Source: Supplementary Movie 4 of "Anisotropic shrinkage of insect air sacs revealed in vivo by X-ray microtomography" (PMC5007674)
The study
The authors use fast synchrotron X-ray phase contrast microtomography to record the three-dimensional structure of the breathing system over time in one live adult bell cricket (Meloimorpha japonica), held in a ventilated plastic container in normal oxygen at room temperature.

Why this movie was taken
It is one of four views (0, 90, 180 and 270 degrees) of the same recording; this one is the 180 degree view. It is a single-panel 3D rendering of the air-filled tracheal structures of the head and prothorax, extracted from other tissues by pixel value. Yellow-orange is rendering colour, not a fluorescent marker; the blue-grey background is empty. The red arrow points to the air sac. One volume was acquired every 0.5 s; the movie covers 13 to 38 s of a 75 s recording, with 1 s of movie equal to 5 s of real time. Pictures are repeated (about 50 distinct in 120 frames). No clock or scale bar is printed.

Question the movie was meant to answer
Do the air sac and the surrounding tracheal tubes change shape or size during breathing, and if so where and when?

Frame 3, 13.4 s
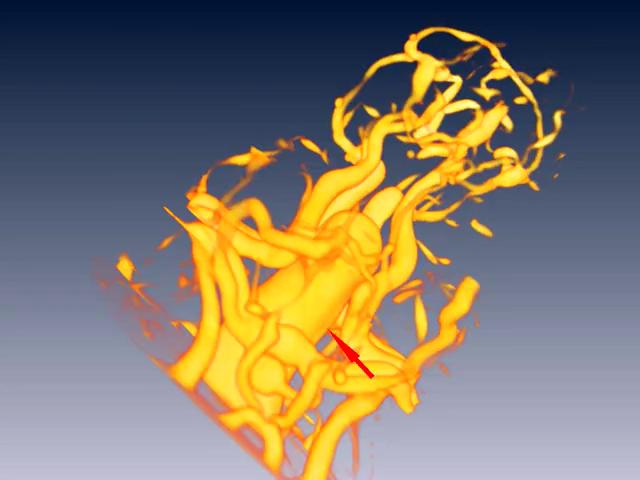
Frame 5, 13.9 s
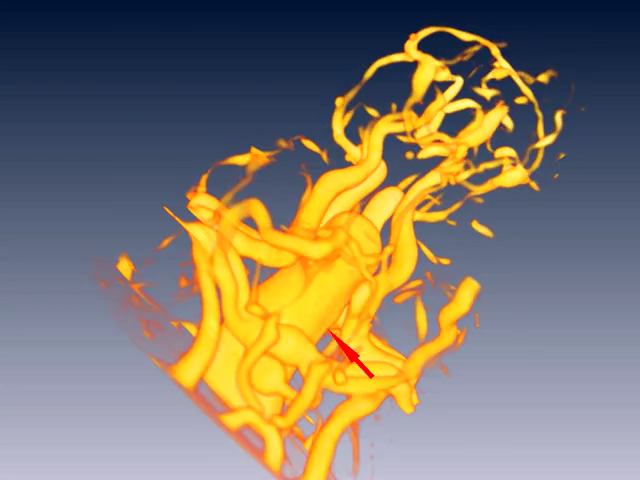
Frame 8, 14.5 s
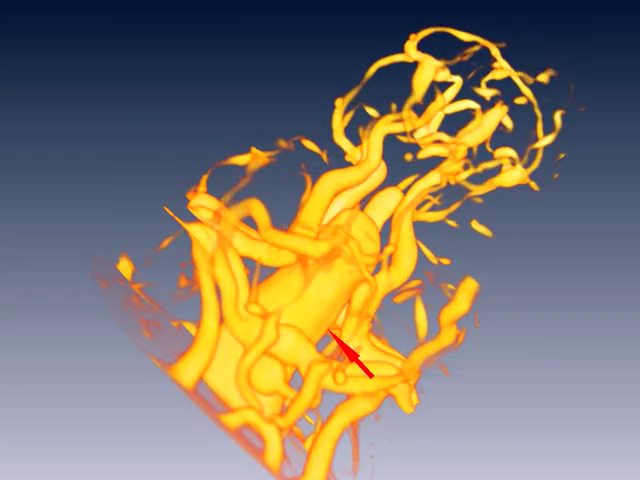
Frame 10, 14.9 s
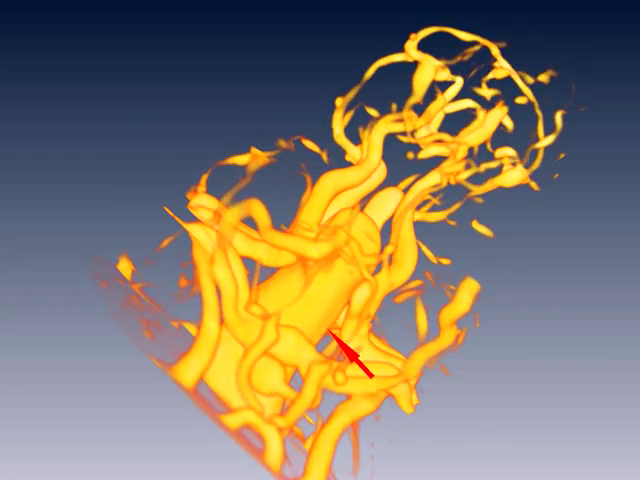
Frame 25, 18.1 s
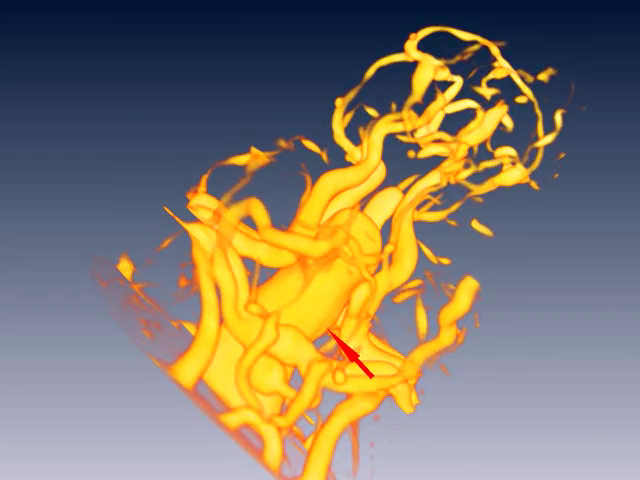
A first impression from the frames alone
Two ends of one air sac deform on different, out-of-step time courses. Seen: the head-side end is dented in three short pulses (about 13.9, 25.2 and 36.3 s, each one to two seconds), while the rear margin makes three slow strokes, with inward movement passing halfway about 8.5 to 9 s apart. The front pulses fall with the rear fully out, starting in, and fully in. At 26.2 s the front recovers while the rear is still moving inward. Established: a rise in hemolymph pressure shared by the body cavity is the usual explanation for sac compression. Inference: one shared pressure acting on an evenly yielding wall would not give this mismatch, so there are probably at least two local drivers, or two pressure sources acting on wall regions of different stiffness. Each end has only three events.

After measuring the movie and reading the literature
Two ends of cricket air sac keep separate rhythms
In one cricket, the rear of a breathing air sac squeezes slowly about every 8.6 seconds while the part nearer the head is dented briefly about every 12 seconds with no obvious fixed timing between them, which is the result the source paper itself plots.

What causes these movements cannot be tested here: there is one animal, and no pressure or muscle record. What can be tested is whether the two ends of this cricket's air sac really follow different time courses. They do, and the source paper already shows it.

The movie holds 50 distinct pictures, and its largest apparent movement is an alternation between volumes, a scan artefact. Apart from that, a slow three-stroke signal remains by the arrow, and three brief front events at about 14, 25 and 36 s. Because a rendering can mislead, I segmented the sac in the paper's slice movies across 75 s. The rear slice cycles smoothly, with eight minima averaging 8.64 s apart. The mid-front slice is nearly steady except for seven dips of 1-2 s, averaging 11.75 s apart. Rotation or shading cannot explain this. Six pulses fall at scattered stages of the rear cycle (R = 0.12), a small sample.

Two details need narrowing. The true tip shrinks in only 4 of 7 pulses, and in 1 of the 3 in this movie. The edge by the arrow best follows rear area with a 2-2.5 s lag, and partly belongs to a foreground structure, so the reader's phase labels do not describe how full the rear is.

One pressure acting on an evenly yielding wall fits poorly. A trunk near the tip shifts at 7 of 7 pulses, and the tip wall shifts in 5 of 5 imaged but not in one control. The rear evidence is mixed: its area rises into 5 of 7 pulses but falls at 14 and 47 s, the silhouette behind the waist plainly widens in 5 of 7, and the paper notes a joint minimum near 25 s. Two independently timed sources are my preferred inference at about 65%; one pressure filtered by unequal stiffness remains possible at 25%. Air pushed backward is a weak further idea: 2 of 3 refills that met a pulse were fast, one was slow.

The source's Figure 3 plots segment periods of 8.5, 11.8 and 22.5 s, Figure 2b a trachea at 11.5 s, and the Movie 2 caption describes the contrast in words. The text discusses a driven point, internal pressure and brief muscle action. A beetle study found unequal pressure between body regions but uniform pressure within the thorax (PMC6465363), which cuts both ways. Grasshopper respiratory compressions need not lock to the heart region (PMC2672055).

The finding is sound in outline, but it is the paper's own main result in a single animal.

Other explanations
1) View rotation or shading: rejected, since cross-section areas show both time courses; under 3%.
2) Scan artefact: the alternation has a two-volume period and cannot give 8.6 or 11.8 s rhythms; under 3%.
3) One shared pressure on an evenly yielding wall: poor fit, since 7 of 7 front dips occur while slice 110 is at widely different stages, and rises in 5 of 7; under 5%.
4) One pressure trace with slow and fast parts, filtered by wall regions of different stiffness: not excluded. The rear is not squeezed at 5 of 7 pulses, but it falls at 14 and 47 s, and all segments are low near 25 s; about 25%.
5) Front squeeze pushing air to the rear: could explain rear rises. Refilling (20-80%) was fastest when pulses fell on it at 36 and 61 s (1.23, 1.18 s), but the third such pulse, at 25 s, had a slow refill (2.15 s), against 1.46, 1.59, 1.96, 2.02 s without a pulse; a later cycle plateaued to 3.82 s. So 2 of 3. It would not explain the rear's own rhythm.
6) Whole-animal jerk: block tracking shows mainly slow sub-pixel drift; local neck movement is not excluded.

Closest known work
Nearest: PMC5007674 (opened, the source): same observation, same animal, with volume traces. Left as new here: only a six-pulse phase check, the repeated shift of a trunk at 7 of 7 pulses, and the warning that the arrow margin is a poor gauge.
PMC6465363 (passages opened): beetle; pressure uniform within abdomen and within thorax, but 62% higher in the abdomen during some movements. Same: body-cavity pressure need not be shared. Differs: between body regions, and its uniformity within the thorax does not favour local pressure differences inside one prothorax.
PMC2672055 (passages opened): grasshopper; trachea and air sac compressions not locked to pericardial sinus compressions. Differs: abdomen, 2D, different structures.
PMC11418177 (passages opened): hawkmoth flight muscles and mesophragma move air sacs. Differs: flight, other sacs.
PMC3061581 (passages opened): moth pupae, air sac compression linked to coelopulses; no two-ended sac.

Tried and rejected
Mean intensity in a rear box gave only the scan alternation; replaced by filtered edge tracking. A background-pixel count of the gap gave a mixed trace without clean strokes. A search for a head jerk at pulses found slow drift only; the same registration did detect the trunk shift at slice 290. Phase locking: none seen, but six pulses have little power. Trunk areas at slice 290 changed by about 1% or less, so displacement rather than collapse is seen there. An earlier claim that the rear widens at every pulse failed on recount: 5 of 7. An earlier claim that refills with pulses are fastest failed in 1 of 3.

